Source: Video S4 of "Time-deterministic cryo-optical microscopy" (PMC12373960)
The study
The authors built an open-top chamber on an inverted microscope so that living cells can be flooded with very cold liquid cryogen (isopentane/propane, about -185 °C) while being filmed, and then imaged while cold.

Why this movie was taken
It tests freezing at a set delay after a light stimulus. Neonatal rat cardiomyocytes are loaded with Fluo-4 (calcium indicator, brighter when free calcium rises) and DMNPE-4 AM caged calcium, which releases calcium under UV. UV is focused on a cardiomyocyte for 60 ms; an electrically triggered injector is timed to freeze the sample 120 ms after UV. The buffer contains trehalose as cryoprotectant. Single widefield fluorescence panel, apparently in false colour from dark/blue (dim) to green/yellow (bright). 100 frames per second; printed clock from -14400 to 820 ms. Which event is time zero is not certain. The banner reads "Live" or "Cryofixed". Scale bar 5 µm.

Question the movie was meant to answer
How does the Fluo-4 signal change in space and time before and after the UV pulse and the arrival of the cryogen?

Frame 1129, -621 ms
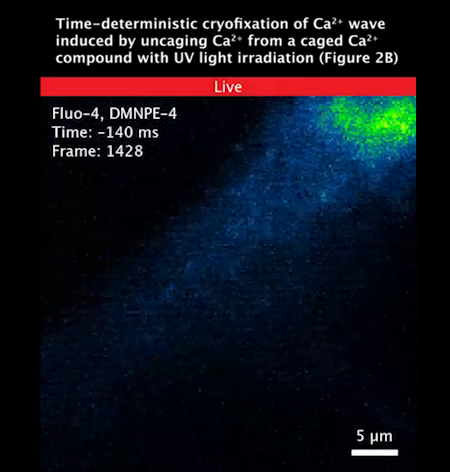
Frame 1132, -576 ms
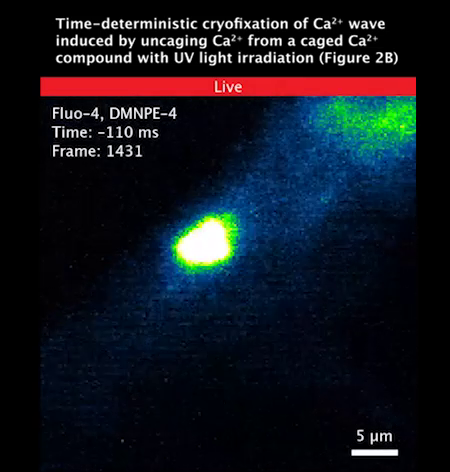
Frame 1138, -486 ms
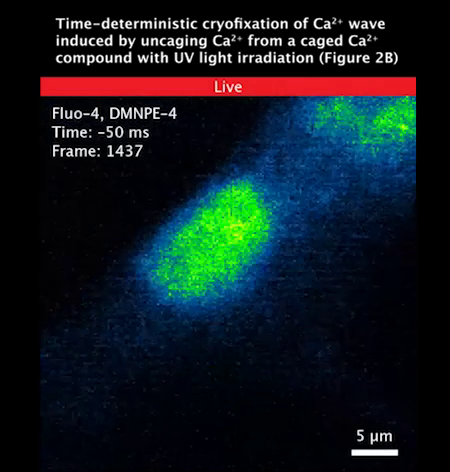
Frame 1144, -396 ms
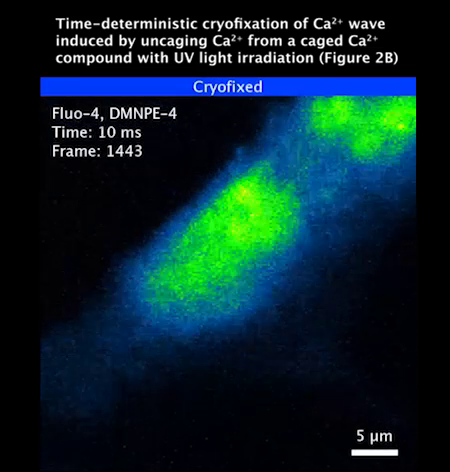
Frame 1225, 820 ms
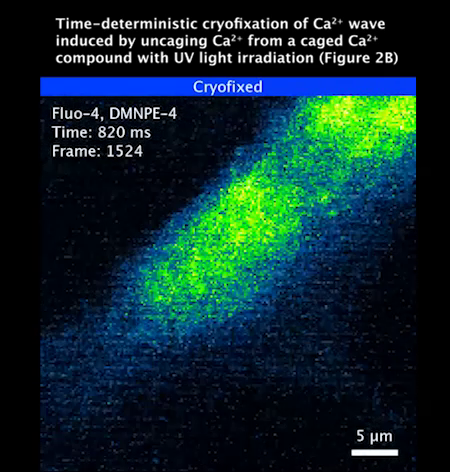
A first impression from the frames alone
Freezing reverses the brightness order: the resting broad end ends up brighter than the calcium wave. Seen: at -50 ms (printed clock) the broad end is clearly dimmer than the wave core. At 10 ms it is close to the core, and by 250 to 820 ms its lobes are at least as bright and in places brighter, while the link has also filled in. Inference: one display rescaling applied to the whole field cannot reverse the order of two regions, so something local changed. Calcium-free Fluo-4 may lose its quenching in the cold and brighten more than bound dye. The frozen image would then partly map dye amount and cell thickness rather than calcium. Much of the change comes after 10 ms, so the cell or the dye was still changing after the nominal freeze. This limits use of frozen Fluo-4 as a calcium readout, although the wave outline survives.

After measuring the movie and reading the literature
Freezing brightens low-calcium areas more than waves
In this one flash-frozen heart cell, areas outside the calcium wave brightened about 1.7 to 2.7 times more than the wave core, so one end of the cell overtook the wave within about 0.1 s; the authors' own supplementary Figure S7 already plots this kind of unequal brightening.

A heart muscle cell carrying the calcium dye Fluo-4 was given a local calcium pulse and frozen 120 ms later. The first reader saw its broad end, dimmer than the wave before freezing, end up brighter. The tests that would settle why, raw counts and frozen calcium-clamped cells, were not available.

The observation holds in this one cell. Relative to the wave core, the broad end went from 0.64 at -20 ms to 0.88 at 10 ms, 1.00 at 40 ms and about 1.08 from 70 ms. Pixels there above the core median rose from 0.4% to 76%. Live-rest and frozen-frozen comparisons show no such spread. But the broad end was oscillating, not resting, and the ratio is flat after about 100 ms.

Gain relative to the core was about 1.7 in the broad end, 2.0 in the link and 2.7 in the far arm, and fell with prior activation, from 2.1 to 0.97. One check narrows this: in the unfrozen first run the link and lower-right arm filled at similar times by ordinary wave spread. Only the broad end and far lower-left arm exceeded that run.

In other movies, unequal gain is consistent in 2 of 3 mid-wave freezes (S1, S6) and ambiguous in S2. Apart from a nucleus-cytoplasm pair in S6, an order crossing appears only in an edge patch of S1, and more slowly than expected. Both Video S5 controls, frozen in one phase, show little dim-bright difference.

The source already plots the likely explanation. Fig. S7, from 13 and 10 cells, shows low-calcium cytoplasm brightening about 3.5-4.7-fold and high-calcium cytoplasm 1.1-2.0-fold. The by-eye quotient, about 1.9 at 10 ms and 2.7 at 50 ms, resembles the far arm's 1.98 at 10 ms and 2.76 at 70 ms, though S7 climbs to 3.2 and the far arm does not. The text uses S7 only for nucleus versus cytoplasm, and the Fig. 2b banner hides much of the broad end.

So unequal cold brightening is supported as a phenomenon. That the cell kept changing after freezing is not shown: the early drift resembles S7, although residual calcium spread in the link cannot be excluded. The molecular cause is untested; quenching loss is an inference, with support only from other dyes, some of which show no temperature effect. Cold autofluorescence, the authors' suggestion, may contribute, since unlit pixels show an additive part; alone it does not explain 1.68 versus 1.09 at equal brightness. Fig. 1d's preserved Kd does not contradict this, as its curves are normalised.

What remains beyond the source is only the caution that brightness order can reverse.

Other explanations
(1) Cold-enhanced autofluorescence or other calcium-insensitive signal, proposed by the authors (Fig. 1 legend). For: positive intercept in unlit pixels (slope 1.53, intercept 0.047) and higher gain in dimmer unlit pixels, 2.5-2.7 falling to 1.67. Against as sole cause: slope 1.53 unlit vs 0.91 wave; at matched brightness 0.3-0.4 gain 1.68 vs 1.09. Contributes 0.4; main cause 0.2.
(2) Calcium kept spreading. For: in the unfrozen run the link and lower-right arm fill at similar times, so those two regions cannot exclude it; the broad end oscillates spontaneously and surpassed the core at about -12.7 s in run 1. Against: the far arm and broad end rise together in the first frozen frame and exceed the time-matched unfrozen run; the wave outline stays. Main cause 0.05; contributes in link or broad end 0.15.
(3) Display scaling, drift, focus, illumination. One scale factor cannot change a ratio; shift below 0.5 px; gain map follows the wave outline. Focus and illumination were not measured independently. 0.04.
(4) Nucleus vs cytoplasm, the paper's textual explanation. It may act in S2 and S6. I could not map nuclei here; S7 shows the calcium effect within cytoplasm alone.

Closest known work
Nearest: PMC12373960 (source, opened). Same: Fig. S7 shows low-calcium regions gaining more than high-calcium ones, as population averages. Different: it does not state that regional order can reverse, nor apply the effect to Fig. 2b. That consequence is all that is left as new.
PMC8664253 (opened, passages): on-stage cryo-arrest; fluorescent-protein quantum yield up about 1.2-fold; no calcium-indicator comparison in the passages returned.
PMC13388028 (opened, passages): in some amine dyes electron-transfer quenching rises with temperature, in others it does not change; other dyes, mild temperatures.
PMC5072694 (opened, passages): Fluo-4 under pressure at 26 °C; no freezing.
PMC6911106, PMC13057215 (not opened; search openings only): rapid cryofixation.

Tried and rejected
Could not be run: raw counts, calcium clamp, calcium-insensitive dye, separate autofluorescence. Run and against artefact: shift, live-live and frozen-frozen nulls, Video S5 controls. Run and mixed: time-matched first UV run (separates broad end and far arm, not link or lower-right arm); additive fit (nonzero intercept); matched brightness (unlit above wave in 4 of 5 brightness bins with gain 1.68-2.12 vs 1.09-1.77 across the four bins at 0.1-0.4 plus 2.58 vs 0.73 in the lowest bin, which I reject because the 0.73 comes from the cell edge and is not believable as a dye effect). In the four usable bins (4 of 4) unlit exceeds wave. Rank correlation was not discriminating. Ratios carry colour-map error; the orange movies use assumed knot positions and Video S2 is noisy and clipped, so I narrowed my earlier 3 of 3 to 2 of 3.

